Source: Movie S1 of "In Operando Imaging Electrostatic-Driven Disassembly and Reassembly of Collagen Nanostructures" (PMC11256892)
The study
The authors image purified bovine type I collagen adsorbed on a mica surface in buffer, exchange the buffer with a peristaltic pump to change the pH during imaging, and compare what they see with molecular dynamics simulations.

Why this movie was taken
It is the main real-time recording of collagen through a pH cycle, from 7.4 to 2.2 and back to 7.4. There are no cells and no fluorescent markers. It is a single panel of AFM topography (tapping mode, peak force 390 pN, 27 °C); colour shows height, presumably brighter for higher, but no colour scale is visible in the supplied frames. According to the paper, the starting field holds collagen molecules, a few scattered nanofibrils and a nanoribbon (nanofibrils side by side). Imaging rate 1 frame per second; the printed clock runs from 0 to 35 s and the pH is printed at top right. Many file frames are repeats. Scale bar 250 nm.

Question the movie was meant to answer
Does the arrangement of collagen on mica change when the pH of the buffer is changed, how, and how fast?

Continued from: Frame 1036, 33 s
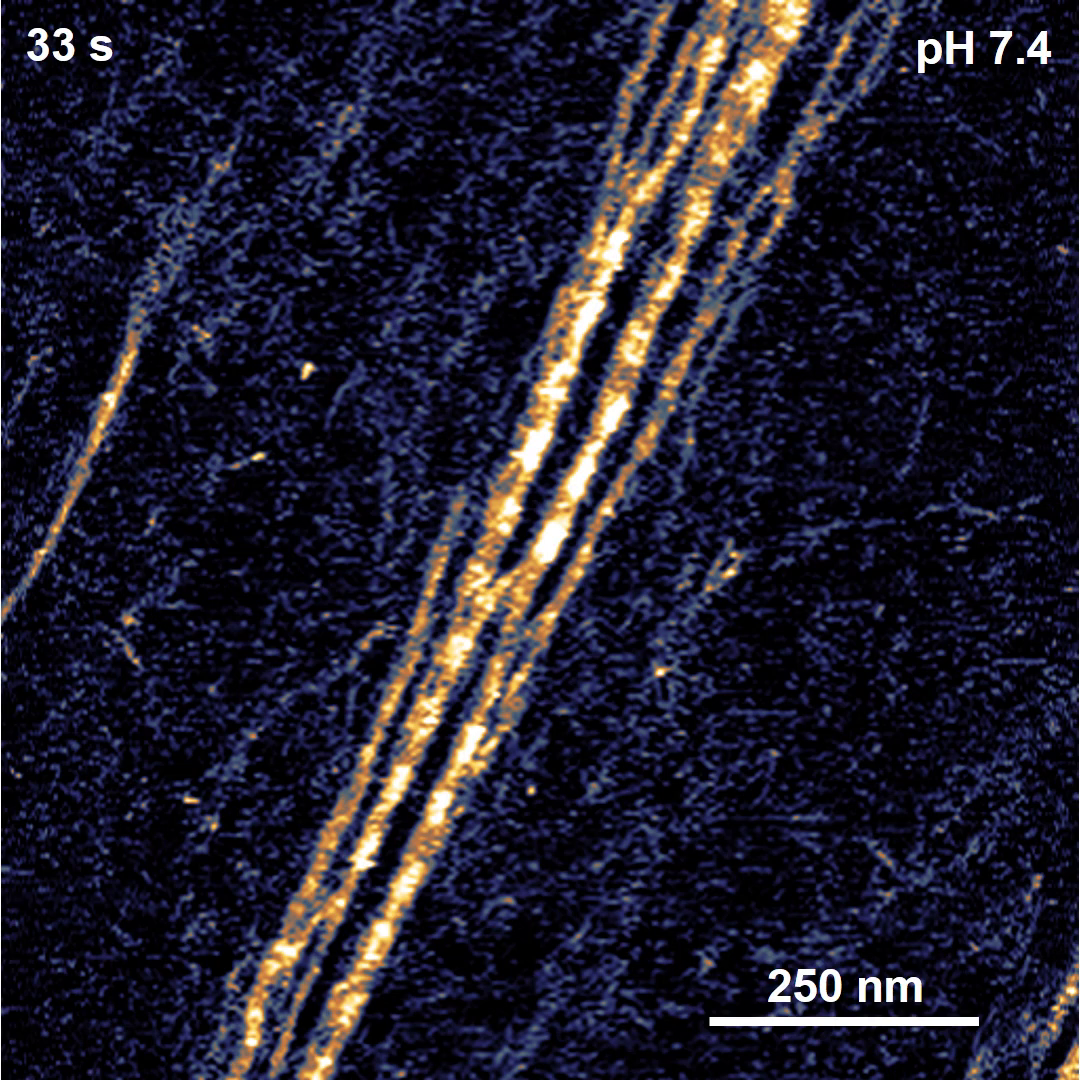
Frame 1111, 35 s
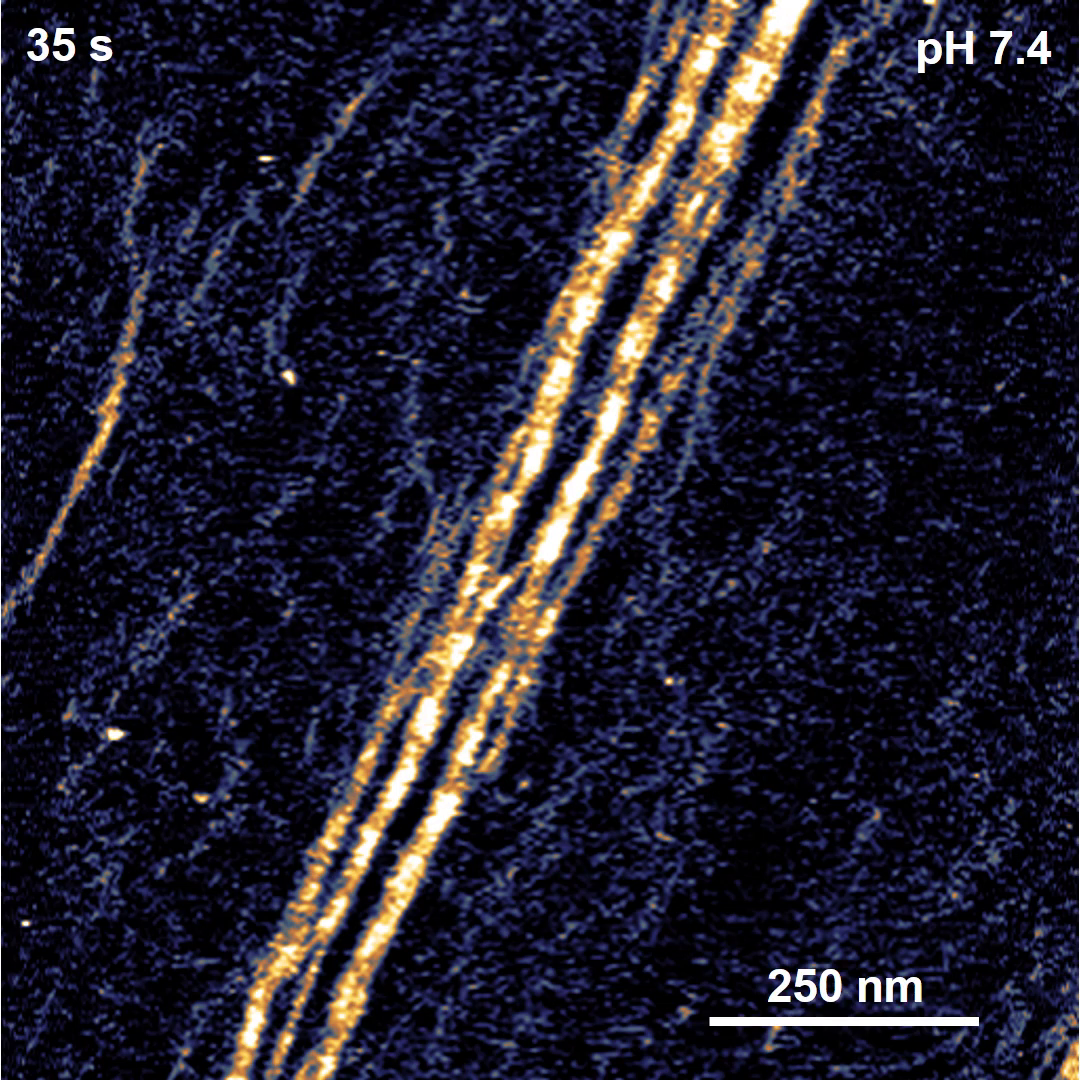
At pH 7.4 the ribbon's inner nanofibrils have settled into regular packing, while helices at its edges still exchange. Tall segments keep their places in the main strands through 35 s, recurring every 67 nm over many repeats, and the two main nanofibrils are separated by a clear gap down to the central junction. That match to the native period makes D-stagger the likeliest reading, and its repeat is again as strong as at the start, about six seconds after neutral buffer first appears, although individual helices are not resolved. Because a weaker repeat held the same positions throughout acid, the register was probably retained rather than rebuilt.

The far-margin strand closes near its top at 34 s but splits lower down, then splays into low, fine strands by 35 s. My 33 s link to its top was therefore too specific: helices with few neighbours loosen wherever contacts fail. The opposite thin strand also frays, so the upper ribbon stays somewhat wider than at 0 s, while the lower half is as narrow as before. The separate thin nanofibril extends upward as a narrower strand.

The forked bundle does not return. Overall, collagen on mica loosens in acid without scattering, then regroups about as fast as it came apart, probably because the helices stayed close, aligned and partly in register.

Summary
Type I collagen assembles side by side when oppositely charged groups on neighbouring helices attract. Acid should neutralise the carboxylates, leaving positive helices that repel one another but are still drawn to negative mica. At pH 7.4 (0-5 s) the ribbon's nanofibrils kept their gaps and junction, with tall segments every 67 nm, the D-period. From the first pH 2.2 scan (6 s) the ribbon spread: most gap depth was lost by 7 s and few gaps remained by 10 s. It then fluctuated until 28 s as a wider, loosened band whose low margins spread slowly, never scattering. Tall patches persisted, still repeating every 67 nm in their pre-acid positions, while long, curved strands became visible on the mica. Some height swings were probably tip tracking. At 29 s, the first scan back at pH 7.4, lengthwise boundaries began to return, and by 30 s they ran along the whole ribbon. The 67 nm repeat regained its starting strength by 35 s. Recovery was incomplete: edge strands stayed frayed, the upper ribbon stayed wider and the forked bundle did not return.

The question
Yes. Acid erases the nanofibril boundaries and spreads the collagen, but leaves its lengthwise repeat in place; neutral buffer restores narrow, separated nanofibrils. Loosening starts at 6 s, is mostly done by 7-8 s and tails off to about 10-12 s; regrouping starts at 29 s, spans the ribbon by 30 s and refines through 35 s. The movie answers clearly for the ribbon's arrangement and its reversibility; compare 0, 11, 28 and 35 s. It answers only partly on speed: scans take a second, buffer exchange is unmeasured, and at both switches the upper field changed before the lower, probably because the pH changed partway through a scan. It does not show the mechanism: charge is inferred, single helices are not followed, and one ribbon in one cycle cannot separate collagen's behaviour from mica's influence.

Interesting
1. Nanofibrils keep their register through acid. The 67 nm repeat stays in step with its 0 s positions in every acid scan, though weaker, and is back at full strength by 35 s. Surviving stacks, crosslinks or helices pinned to mica could template regrouping. Fairly sure of the register, unsure of the holder. Test: vary acid duration, repeat cycles, and compare crosslink-poor collagen and weaker-binding surfaces.

2. Loosening and regrouping look about equally fast, each mostly done in one to two seconds. Both may be set by buffer exchange, with little distance for the helices to travel. Low to moderate confidence, since the exchange rates may differ. Test: uncage protons or base locally, track pH with a dye, and scan faster.

3. Acid reveals a mesh of curved strands, about two to four times denser than at neutral pH, that appears and fades with each pH switch, partway through the same scan as the ribbon's change. Mica may hold helices more firmly in acid, then lose them to bundles or solution. Moderately sure it follows pH, unsure of the cause, because tip forces may change too. Test: measure adsorbed mass by QCM-D on silica and by labelled collagen on mica, varying salt and tip force.

